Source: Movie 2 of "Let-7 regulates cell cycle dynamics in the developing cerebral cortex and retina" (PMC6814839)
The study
The authors follow microRNA activity in cultured cells and in embryonic mouse cortex and retina, using fluorescent sensors, and ask how it relates to the cell cycle.

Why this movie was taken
It belongs to a live-imaging pair comparing a let-7 sensor with a miR-1 sensor, the comparison control. From the text and file order this should be the miR-1 sensor; the caption gives only the number, so the sensor is not fully certain. HER10 cells (an immortalised human embryonic retinoblast line) were transfected with the sensor and nuclear H2B-mCherry. Green: sensor GFP, which is repressed when the microRNA is active. Red: mCherry, marking transfected cells. White/grey: DNA (SiR-DNA). Red and green together look orange or yellow. Single panel, spinning-disk confocal, one frame every 7 min; the printed clock (h:m:s) runs from 0 to 28:49:00. White arrows mark the followed cell or cells. No scale given.

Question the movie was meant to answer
Does sensor GFP brightness in a single cell change over the cell cycle, and if so when and how?

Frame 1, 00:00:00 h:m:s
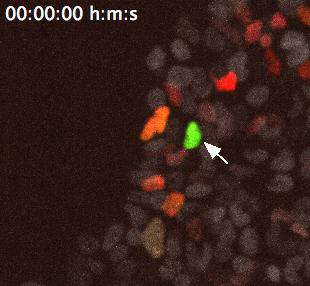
HER10 retinoblasts, an immortalised and cycling human line, grow here as a crowded patch beside cell-free space. SiR-DNA reveals the nuclei of the whole population, and H2B-mCherry reports the transfected minority. Those cells also transcribe a GFP mRNA carrying microRNA target sites. An active matching microRNA, loaded into Argonaute, would block translation of that mRNA and hasten its decay. GFP protein already made would persist until degraded or diluted by growth and division, so brightness should lag behind microRNA activity. If this is the miR-1 sensor, repression should be slight, because miR-1 is known mainly from muscle; it would then show how GFP behaves through a cycle without strong targeting.

The arrowed cell is producing abundant GFP relative to mCherry, which argues against strong repression. Its GFP fills a compact, smooth nuclear outline, so the reporter is probably nuclear. That undivided outline suits interphase, but one frame cannot separate G1, S and G2. Transfected neighbours range from mixed GFP and mCherry to almost mCherry alone. Unequal plasmid uptake or expression could produce that spread as readily as differing microRNA activity, so the useful comparison is each cell with itself over time.

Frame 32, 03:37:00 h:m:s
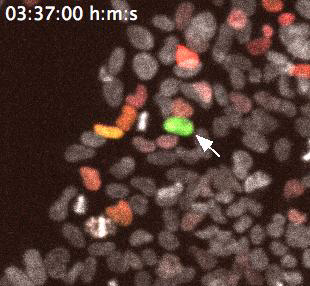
The arrowed cell stays in interphase, keeping one smooth, undivided nucleus and strong GFP, so nothing yet suggests a cell-cycle switch in sensor output. Its slightly paler tone comes with rising SiR-DNA across the population, probably dye uptake rather than DNA synthesis, so it is not evidence of GFP loss. Cells at the patch edge move outward farther than the arrowed cell, as the sheet spreads into free space.

The culture is cycling. The untransfected cell just beside the arrowed one has a smooth nucleus at 02:55, a chromosome ring at 03:02 and a narrow plate by 03:16, so it goes from envelope breakdown to alignment in about 20 minutes. The ring is probably a prometaphase rosette seen end-on; the plate, seen edge-on, is metaphase. Elsewhere, separated chromatin pairs indicate anaphase.

The large, weakly labelled nucleus at the lower edge enters mitosis too: it is smooth at 03:23, holds condensed chromosomes at 03:30, and by 03:37 most form a bright central plate with others scattered to either side, probably not yet aligned.

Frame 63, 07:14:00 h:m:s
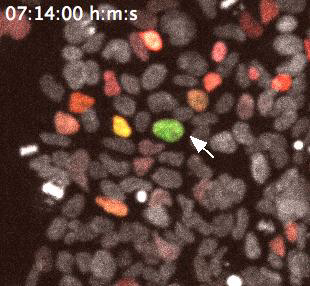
The arrowed cell remains in interphase. Its nucleus broadens briefly near 05:36 to 06:04, then returns to about its earlier area, which fits flattening or turning more than steady growth. Its GFP falls by roughly 15% between 04:40 and 07:14 while H2B-mCherry in the same nucleus stays level. Dilution or focus explains that poorly, since either would dim both; GFP synthesis probably now lags slightly behind loss, through weaker transcription or mild repression alike.

Two transfected neighbours change the other way: the one nearer the free edge and the one that was touching the arrowed nucleus gain GFP relative to mCherry without dividing. GFP output can therefore rise within interphase, probably through continued synthesis, so cells need not follow one synchronized course.

The earlier mitotic readings hold. The plate beside the arrowed cell splits at 03:44, and its daughters decondense within about 15 minutes. The weakly labelled lower cell gathers its outlying chromosomes into one plate by 03:51, holds it for over an hour, and parts its sisters from 05:08. One compact, SiR-DNA-bright body persists for over two hours, probably a dying cell.

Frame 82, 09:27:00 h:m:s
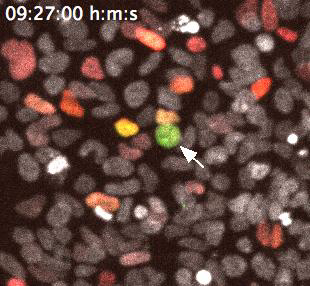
The arrowed cell probably remains in interphase: its nucleus rounds from a long oval by about 08:24 but shows no chromosome plate or split. Rounding can precede mitosis, though turning or crowding by the GFP- and mCherry-positive neighbour that reaches it could do the same. The nuclear profile swells a little as it rounds and then returns almost to its 07:14 area, so shape is changing more than size. GFP shows no clear further decline, suggesting synthesis roughly balances loss, with no sign of a new repression step. H2B-mCherry in the same nucleus rises by about a quarter, so a tone shift toward mCherry now comes from mCherry gain.

Reporter output still drifts within interphase elsewhere. The mCherry-dominant cell beyond that neighbour gains GFP relative to mCherry without dividing, probably as GFP accumulates.

Division continues unsynchronized. An untransfected cell above the arrowed one holds clumped chromosomes at 07:35 and a separated pair, probably anaphase, at 07:56. Lower down, clumped chromosomes at 08:45 become a plate by 09:06, still unseparated at 09:27; the transfected nucleus beside it bends, probably pressed by mitotic rounding.

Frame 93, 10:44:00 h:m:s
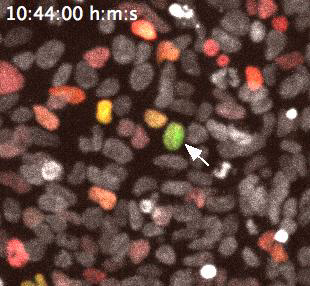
The arrowed cell remains in interphase. Its nucleus is round until about 10:02, then becomes oval and reorients by 10:44 without condensing or dividing, so the earlier rounding was not mitotic entry; migration and contact with its moving neighbour probably reshape it. GFP stays strong and nearly level while H2B-mCherry keeps creeping up, so the slight shift toward mCherry is mainly mCherry accumulation and does not show a repression step.

Untransfected cells nearby show how quickly mitosis passes. The plate beside the bent transfected nucleus stays aligned through 09:55 and separates by 10:02, probably once the spindle checkpoint is satisfied. Toward the lower right, another cell shows a chromosome ring at 09:34, irregular chromosomes at 09:41, a plate by 09:48 and two daughter masses by 10:09, about 35 minutes in all. Near the left side, a plate-like mass opens into a ring that persists to 10:44, probably a rosette or an end-on plate awaiting anaphase. The arrowed cell, by contrast, has gone over ten hours without dividing, so its reporter has yet to be tested through mitosis.

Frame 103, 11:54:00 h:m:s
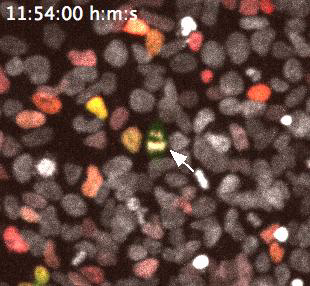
The arrowed cell has entered mitosis. Its nucleus rounds from 10:58 and looks grainier by 11:33, probably late G2 passing into prophase. Between 11:33 and 11:40 the nuclear envelope evidently breaks down: chromosomes form a ring marked by SiR-DNA and H2B-mCherry, while GFP spills into a dim halo filling the cell. By 11:54 most chromosomes form a plate and a smaller group lies to one side, probably still congressing; a tilted early anaphase is less likely.

The abrupt GFP dimming is best explained by nuclear GFP spreading through a larger volume. It takes one frame, too fast for microRNA repression to remove stable protein. The release also supports a nuclear reporter that is mostly not chromatin-bound, though the chromosomes' tint may mean some GFP stays on them.

Not every mitosis here is quick: the untransfected plate beyond the arrow holds from 10:58 to 11:54 without separating, and the left-hand cell alternates between ring and plate views, probably a rotating spindle before anaphase.

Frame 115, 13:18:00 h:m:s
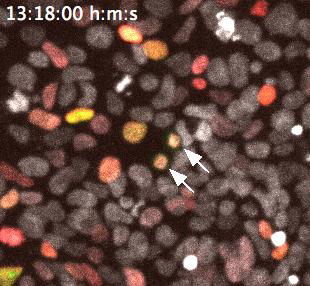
The arrowed cell completes chromosome alignment and divides. The side group present at 11:54 joins the plate by 12:22, so those were late-congressing chromosomes, not early anaphase. The plate then holds and tilts through 13:04, probably as the spindle rotates and checkpoint signalling fades. By 13:11 two short chromatin bars already lie well apart, across the plate's last orientation, and by 13:18 they have rounded up. Sister separation therefore falls within one 7-minute step, about 85 to 100 minutes after envelope breakdown.

The GFP dispersed through the cell also fades, by about a quarter between 12:01 and 13:04. Turnover while mitotic protein synthesis is low could do this, though a shifting focal plane could contribute. Both daughters inherit GFP, partly as a faint cytoplasmic rim around compact chromatin, which looks richer in mCherry and SiR-DNA. Nuclear import has probably barely begun, so low nuclear GFP here does not show repression.

The untransfected plate beyond the arrow also separates, between 12:22 and 12:36, so a long metaphase is not peculiar to the sensor cell. Near the top, a SiR-DNA-bright body breaks into fragments, probably apoptosis.

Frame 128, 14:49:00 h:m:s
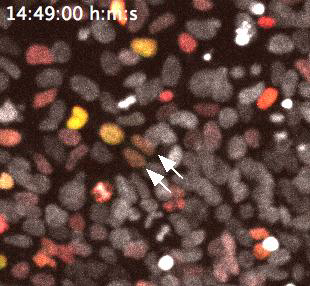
The two daughters rebuild interphase nuclei, enter early G1 and lose much of their GFP. By 13:46 their compact chromatin masses have become larger, smooth ovals, and the cytoplasmic GFP rim has faded faster than the nuclear signal, which fits nuclear re-import. The nuclei nevertheless dim: from 13:46 to 14:49 nuclear GFP falls by about half, while H2B-mCherry falls by only about a fifth as chromatin decondenses and nuclei spread. Swelling therefore explains only part of the change, and GFP itself is being lost or left unreplaced. In HeLa cells, ordinary GFP has a half-life near 26 h and destabilized GFP near 2 h (PMC5626736), so this reporter is probably a destabilized form. Its brightness would then follow synthesis within a few hours. The daughters stay closely matched, which suggests nearly equal inheritance. Repression and weak early-G1 transcription would look the same.

The mCherry-rich cell diagonally below them now enters mitosis: its nucleus rounds, notches by 14:00, becomes lobed, and by 14:49 holds condensed SiR-DNA-bright chromosomes, probably prometaphase. An untransfected plate near the daughters separates between 14:00 and 14:21, while another, farther up, rotates for over 90 minutes without separating, consistent with delayed anaphase.

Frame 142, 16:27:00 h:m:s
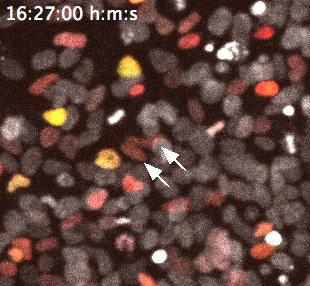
The two daughters stay in interphase, probably G1, and their GFP sinks to its low point. Nuclear GFP keeps falling until about 15:45, to roughly a third of its level just after nuclear rebuilding, and then levels off in both sisters. H2B-mCherry stays near its early-G1 level, so this is real GFP loss and not only nuclear swelling, which would dilute both proteins. Their nuclei move apart, meet again and elongate. Nearby undivided cells stay GFP-rich, which argues against bleaching alone. Post-mitotic repression is plausible, but lower transcription or plasmid loss would also fit; if this is the miR-1 sensor, miR-1 is an unlikely cause.

The mCherry-rich cell below confirms its prometaphase reading: it forms a plate by 15:03, holds it through 15:24, has separated by 15:38, and its daughters decondense into larger nuclei by 16:27. The GFP-rich neighbour rounds by 16:13 and turns mottled by 16:27, possibly prophase, as the mother's nucleus did before envelope breakdown. The untransfected plate above still has not separated, now beyond three hours, suggesting checkpoint arrest.

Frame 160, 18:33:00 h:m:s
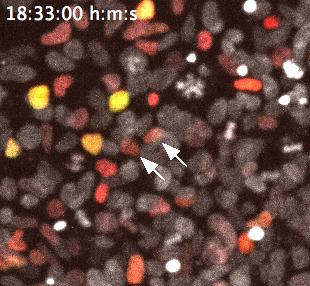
The two daughters remain in interphase with GFP flat at its low level, while H2B-mCherry climbs by roughly a third in both. The continuing tone shift toward mCherry is therefore mostly mCherry gain, through synthesis and the compaction of their nuclei by 18:12, and no longer GFP loss. Compaction should concentrate nuclear GFP too, so its failure to rise in step suggests weak GFP production, but cannot separate microRNA repression from lower transcription of the sensor. The rising mCherry shows that these cells still make reporter protein in general. GFP-rich undivided cells toward the free edge stay bright.

The mottled GFP-rich neighbour keeps a smooth, undivided nucleus throughout, so the possible prophase reading at 16:27 was wrong. The long-delayed untransfected plate above the daughters separates between 16:48 and 16:55, more than three and a half hours after it formed, into two masses that soon decondense; its checkpoint delay was reversible, not a permanent arrest. A weakly mCherry-labelled cell lower down progresses from condensed chromosomes to a plate by 17:02 and separated masses by 17:30. Farther up, scattered condensed chromosomes at 18:33 suggest a new prometaphase.

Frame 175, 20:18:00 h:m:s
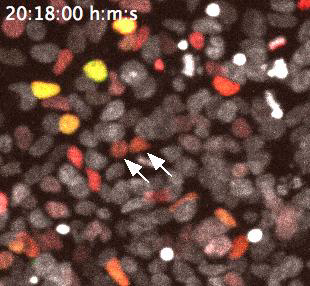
The two daughters remain in interphase seven hours after division, both with little GFP. GFP stays at its low level, while H2B-mCherry goes on strengthening gently in both. The right daughter's paler look near 18:40 to 19:08 comes from an overlapping SiR-DNA-labelled nucleus; clear of it, she carries slightly more GFP than her sister. The sisters become neighbours again by 20:04. Low synthesis matching loss could sustain the low level, with or without microRNA repression.

Undivided neighbours keep abundant GFP, and the brightest shifts further toward GFP relative to mCherry. This further weakens general bleaching and shows that cells can keep accumulating reporter without dividing.

The untransfected prometaphase cell farther up draws its chromosomes into a three-armed figure from about 18:40 to 19:15, suggesting a spindle with three poles. It then shows a thick bar at 19:29, a ring by 19:57 and a thick plate at 20:18, so the poles may have clustered into a more bipolar spindle, although a turning figure could look similar. Its sisters have not separated, probably because faulty attachments keep the checkpoint on.

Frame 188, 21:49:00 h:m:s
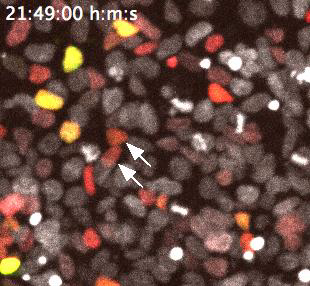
The two daughters remain in interphase about 8.5 hours after division, and their reporters now diverge. The former right daughter, now the upper one, begins to regain GFP from about 21:00 and has nearly doubled it by 21:49, while her sister stays at the floor. Both nuclei stretch, slide past each other and end stacked, and H2B-mCherry strengthens in the upper one too, so some of her gain could be concentration. Still, her GFP rises at least in proportion, which fits renewed net synthesis. A reporter that recovers cannot have been lost as plasmid from this sister. Undivided neighbours stay GFP-rich.

The untransfected cell against the daughters turns granular, then shows irregular condensed chromosomes by 21:49, probably prophase to prometaphase. Toward the upper right, an mCherry-labelled plate separates by 20:46 and its daughters decondense with little GFP.

The thick plate noted at 20:18 probably turns end-on, appearing as a ring by 20:32, then as a plate again from about 21:07, still unseparated. It also shifts position, so a neighbour entering mitosis cannot be excluded.

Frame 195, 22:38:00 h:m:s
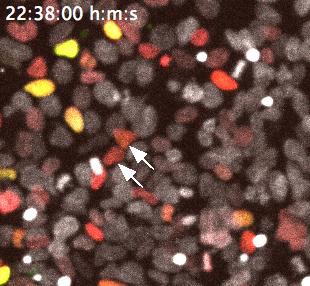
The two daughters stay in interphase, nearly nine and a half hours after division, and are no longer matched. The upper sister holds about twice the GFP she had at her low point and roughly four times her sister's, with a GFP-to-mCherry ratio more than twice as high. Their nuclei press together until they look almost joined at 22:10, then bend into wedges as the cells shift. Neither condenses. Since the sisters share a birth time, mother and surroundings, the difference argues against a recovery clock set by division alone; unequal plasmid share, transcription or microRNA activity could each produce it. The GFP-rich neighbour elongates without dimming.

The untransfected cell against the daughters confirms its mitotic entry: its chromosomes form a plate by 21:56 and remain aligned at 22:38. Faster completions surround it. A plate to the right turns, then separates between 21:56 and 22:03. The plate below the daughters splits between 22:24 and 22:31, showing how abruptly cohesion is lost once the checkpoint is satisfied.

The long-delayed plate above instead becomes a paler, rounded clump. An end-on view is likely, though exit without chromosome separation is possible.

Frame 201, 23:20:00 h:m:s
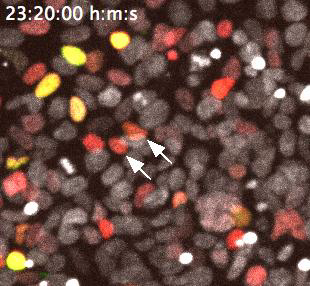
The two daughters stay in interphase about ten hours after division, while mitosis beside them reshapes their surroundings. The untransfected plate against them enters anaphase by 22:45, and one SiR-DNA-bright sister mass reaches the lower daughter, passing over or under it through 22:52. That brightness belongs to the neighbour and is not condensation in the sensor cell. By 22:59 both masses have largely decondensed, and a paler nucleus settles against the arrowed pair. The lower daughter's nucleus becomes smaller and stronger in H2B-mCherry, probably squeezed or turned, without forming chromosomes. Her GFP stays near its floor; the upper sister holds her partial recovery without further gain, and undivided neighbours stay GFP-rich.

The weakly mCherry-labelled plate near the bottom separates between 22:52 and 22:59, and the upper-right untransfected plate separates by 23:13, both soon decondensing. The long-delayed cell above has not left mitosis: beside the same small companion body, its chromatin tightens again into an irregular, branched figure from 22:45 to 23:20. That argues against the suggested exit and favours prolonged checkpoint delay on a misbuilt spindle.

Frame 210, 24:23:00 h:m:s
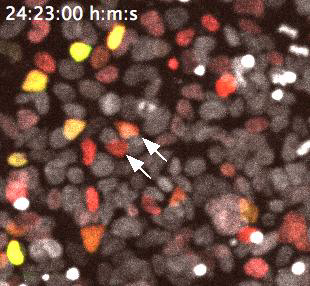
The two daughters remain in interphase 11 hours after division, and the upper sister's GFP begins climbing again, to about three times the lower sister's. Her nucleus stretches to a thin wedge by 24:02, then shortens and brightens by 24:16. Part of that brightening is concentration in a smaller profile, and part is an overlapping SiR-DNA-labelled nucleus, seen as a pale patch on one side. Her higher GFP-to-mCherry ratio persists through these changes, so neither compaction nor overlap explains it, and unequal synthesis, plasmid share or turnover remains likely. Neither sister regains the mother's GFP level.

Nuclei here tolerate strong deformation: the GFP-rich cell near the left edge pulls from a thin, bent shape into an oval without losing its reporter, probably after a tight passage. An mCherry-dominant cell below the daughters also elongates and moves toward them.

The untransfected plate below the daughters enters anaphase between 23:34 and 23:48, and its sisters decondense by 24:02. The irregular clump near the top fades without a clear separation, so exit without division is possible again, though focus loss is too.

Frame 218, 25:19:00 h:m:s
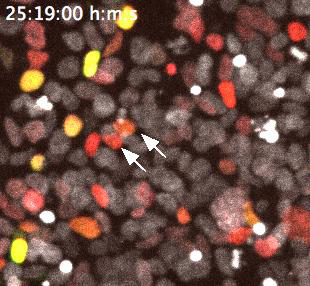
The two daughters remain in interphase about 12 hours after division, and the upper sister keeps regaining GFP, by about a third in this hour, with her GFP-to-mCherry ratio rising too. Her nuclear profile hardly changes in area, so this is better explained by net synthesis than by concentration. A spotty SiR-DNA-bright nucleus, perhaps a dying one, settles against her by 25:12, and the pale patch between the daughters is probably overlap rather than chromosome condensation in either. The lower sister strengthens in mCherry by 25:19, partly through compression as the mCherry-dominant neighbour closes in, yet her GFP stays low. The GFP-rich cell nearer the top becomes long and slightly waisted without dimming or condensing chromosomes, so its shape probably reflects squeezing, not division.

Untransfected cells keep dividing. One toward the lower right gathers scattered chromosomes at 24:58 into a plate by 25:12, a rapid congression. A very bright, lobed chromatin mass farther up travels and sheds smaller pieces by 25:12, without two even daughter masses: apoptosis or a disordered, possibly multipolar mitosis would both fit.

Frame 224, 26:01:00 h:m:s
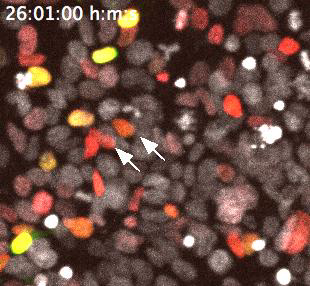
The two daughters stay in interphase nearly 13 hours after division. The upper sister's nucleus becomes a smooth oval as the spotty chromatin moves off it, and her GFP now approaches four times its post-mitotic low, above where it stood just after nuclear rebuilding but still less than half the mother's. The lower sister shows no comparable recovery. She is pressed against the mCherry-dominant neighbour; they look almost joined at 25:47, but both outlines reappear, so fusion is unlikely. The waisted GFP-rich cell becomes oval again undivided, confirming squeezing. The very GFP-rich cell at the lower left shows GFP in a thin process, so its reporter is not wholly nuclear.

Near the top, an mCherry-labelled nucleus condenses by 25:40 and forms a plate by 26:01. The lower-right plate separates between 25:40 and 25:47, about 35 minutes after forming. Farther up, an untransfected cell holds three-armed chromatin from 25:26 onward, suggesting a tripolar spindle. It entered mitosis only at about 25:12, from an intact nucleus, so it is probably not the long-delayed cell.

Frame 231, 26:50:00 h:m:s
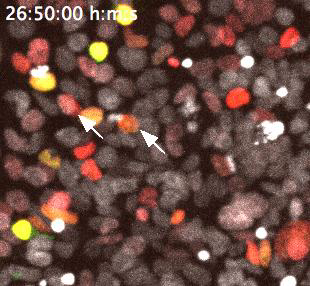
The two daughters remain in interphase about 13.5 hours after division, and the lower one is actively migrating. Its nucleus slips free of the mCherry-dominant neighbour by 26:29, narrows beneath the GFP-rich oval cell, and by 26:50 is followed as a full oval on that cell's far side. It probably squeezed over or under it, since both nuclei keep their own outlines and reporter balance. Once clear, it is paler in mCherry but shows no GFP recovery, so its earlier strong mCherry was partly compression or overlap. The upper sister keeps the GFP she regained, now level, though spotty chromatin overlaps her again.

The mCherry-labelled plate near the top separates by 26:08, and its daughters then decondense. The three-armed chromatin persists to 26:15 and breaks apart by 26:22, about 70 minutes after mitotic entry. Two masses move clear and a third appears to lie over a labelled nucleus, so a tripolar anaphase is likely though not certain. A dimmer GFP-positive nucleus to the daughters' lower left becomes bilobed by 26:50 without visible chromosome condensation, which fits squeezing better than division.

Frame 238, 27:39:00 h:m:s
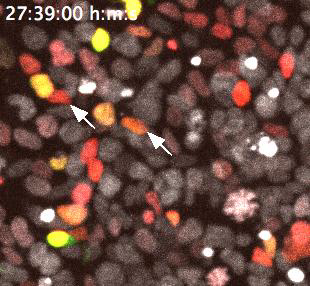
The two daughters remain in interphase more than 14 hours after division, and their GFP difference is now stable. The upper sister has levelled off at just under half the mother's GFP, as if synthesis again balances loss; the lower stays near her floor. The lower sister keeps migrating: its nucleus narrows as it reaches a GFP-rich cell, then lies flattened against it, stronger in mCherry, probably through compression. A mobile, irregular SiR-DNA-bright body, perhaps a dying cell, passes beside it at 27:32, so that brightness is not sister condensation. The upper sister lengthens and sheds its overlapping spotty chromatin.

The exceptionally large, weakly mCherry-labelled nucleus at lower right enters mitosis. Its chromatin coarsens by 27:18 and resolves into condensed chromosomes, radiating as a rosette by 27:39, probably prometaphase seen end-on. Its size suggests polyploidy. A smaller mCherry-labelled cell near the bottom shows a plate at 27:32 and a rosette-like face at 27:39, probably a turning spindle.

The bilobed GFP-positive nucleus draws into one compact, notched body, supporting squeezing over division. The brightest GFP cell moves toward its GFP-filled process, which fits cytoplasm leading its nucleus.

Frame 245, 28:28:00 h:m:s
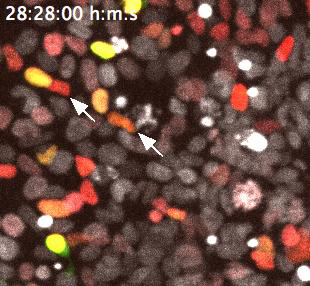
The two daughters remain in interphase about 15 hours after division, already longer than the mother was watched before entering mitosis, though her cycle began off-camera. The lower sister stays pressed end-to-end against its GFP-rich neighbour, and the upper becomes a thin wedge. Neither condenses chromosomes. The upper keeps the GFP she regained and the lower has regained almost none, so the sisters differ several-fold in GFP at similar mCherry. The cause is still unresolved. Part of the long interphase could be a dye effect, since SiR-DNA delays mitotic entry in other human lines (PMC5962532).

The large untransfected nucleus beside the upper sister enters mitosis. It turns granular by 28:14, forms clumped chromosomes by 28:21 and a three-armed figure by 28:28, suggesting a multipolar spindle, perhaps in a polyploid cell. The large mCherry-labelled rosette draws inward but neither aligns visibly edge-on nor separates in about 50 minutes, so checkpoint signalling probably persists. The smaller mCherry-labelled cell instead separates by 27:46, within one frame, and its daughters then decondense.

The mobile SiR-DNA-bright body becomes a cluster of lobes beside a very GFP-rich cell, supporting apoptotic fragmentation.

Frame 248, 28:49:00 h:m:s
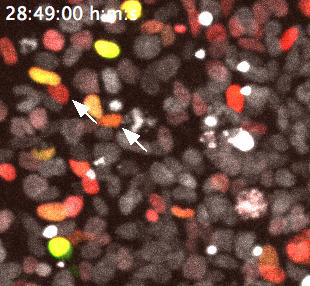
The two daughters end the movie in interphase, about 15.5 hours after division, with opposite GFP outcomes. The mCherry-rich sister's nucleus relaxes from a stretched shape into a wider, dimmer oval, as if compression eased, and has regained almost no GFP; its sibling keeps about four times its post-mitotic low, still under half the mother's level. In this lineage, then, GFP fell within about two and a half hours of division and later returned in one daughter only. That return shows the sensor could be expressed again, which weakens plasmid loss for that sister but not for the other. If this is the miR-1 sensor, changes in synthesis are likelier than microRNA repression; more lineages would be needed.

Mitosis beside them remains troubled. The three-armed chromatin persists through 28:49, supporting a multipolar spindle held before anaphase. The large mCherry-labelled cell keeps unseparated chromosomes for about 70 minutes, probably under checkpoint control. Between two mCherry-rich nuclei, scattered untransfected chromatin becomes two compact masses by 28:42; late anaphase is possible, but patchy separation beforehand also fits apoptosis. Near the upper left, another nucleus forms clumped chromosomes, probably entering prometaphase.

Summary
HER10 retinoblasts divide out of step while migrating and squeezing past one another. Transfected cells make H2B-mCherry, which stays on chromatin, and a largely nuclear GFP whose mRNA carries microRNA target sites. GFP brightness therefore combines synthesis, loss, dilution and localization with any repression.

The followed cell begins GFP-rich and stays in interphase for over 11 hours; its GFP sinks modestly until about 08:00 and then holds while mCherry creeps up. Its nuclear envelope breaks down between 11:33 and 11:40, and GFP spreads through the cell. Late chromosomes join the plate by 12:22, and sister chromatids separate between 13:04 and 13:11. Both daughters rebuild nuclei by 13:46. Their GFP then falls by about two thirds by 15:45 and stays low for some five hours, while mCherry rises about 2.5-fold from then to the end. From about 21:00 one sister regains GFP, reaching about four times its low by 26:00, just under half the mother's level; the other does not. Neither divides again by 28:49. Several neighbours, with no division seen, stay GFP-rich or gain GFP, so bleaching alone is unlikely.

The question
Partly. GFP changes in this lineage: high in interphase (00:00:00), abruptly dispersed at mitosis (11:40–11:54), falling after division (13:46–15:45), low until about 21:00, then rising in one daughter (21:00–26:00). The mitotic dimming is mostly release from the nucleus. The fall after division is real GFP loss, faster than stable GFP would allow, so the reporter is probably destabilized; microRNA repression and weaker transcription both remain possible. In the companion movie the swing is larger: the mother's GFP falls about fivefold over the 11 hours before mitosis, the daughters are almost GFP-free for about four to six hours, and both then exceed her starting level. A post-division low is thus shared, while the strong pre-mitotic fall and full recovery are not. That would fit miR-1 here and let-7 there, but with one mother per movie, no phase marker and uncertain sensor identity, neither a recurring cycle nor its cause is established.

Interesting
1. Some mitoses stall: one untransfected plate waits over three and a half hours, another cell stays condensed about five hours, and three-armed figures appear, one probably dividing in three. Polyploidy with multipolar spindles is plausible. SiR-DNA is a less obvious cause of delay, because in other lines it lowers mitotic entry (PMC5962532) and bridges anaphases without lengthening mitosis (PMC10509460). Delay is certain, cause moderate to low. Image centrosomes and spindles, measure ploidy, and vary dye and light.

2. GFP-rich cells near the free edge keep or gain reporter without a visible division. Long or arrested cycles may let GFP synthesis outrun loss, or microRNA activity may be low there. I am fairly sure of the pattern, unsure of the link. Combine FUCCI with a target-free GFP control, and induce arrest.

3. The sisters diverge from about 21:00, ending several-fold apart in GFP at similar mCherry. Unequal plasmid inheritance or transcription could explain it, as could differing microRNA activity or cell-cycle timing. Sure it is real. Compare many sister pairs carrying integrated target-bearing and target-free reporters.

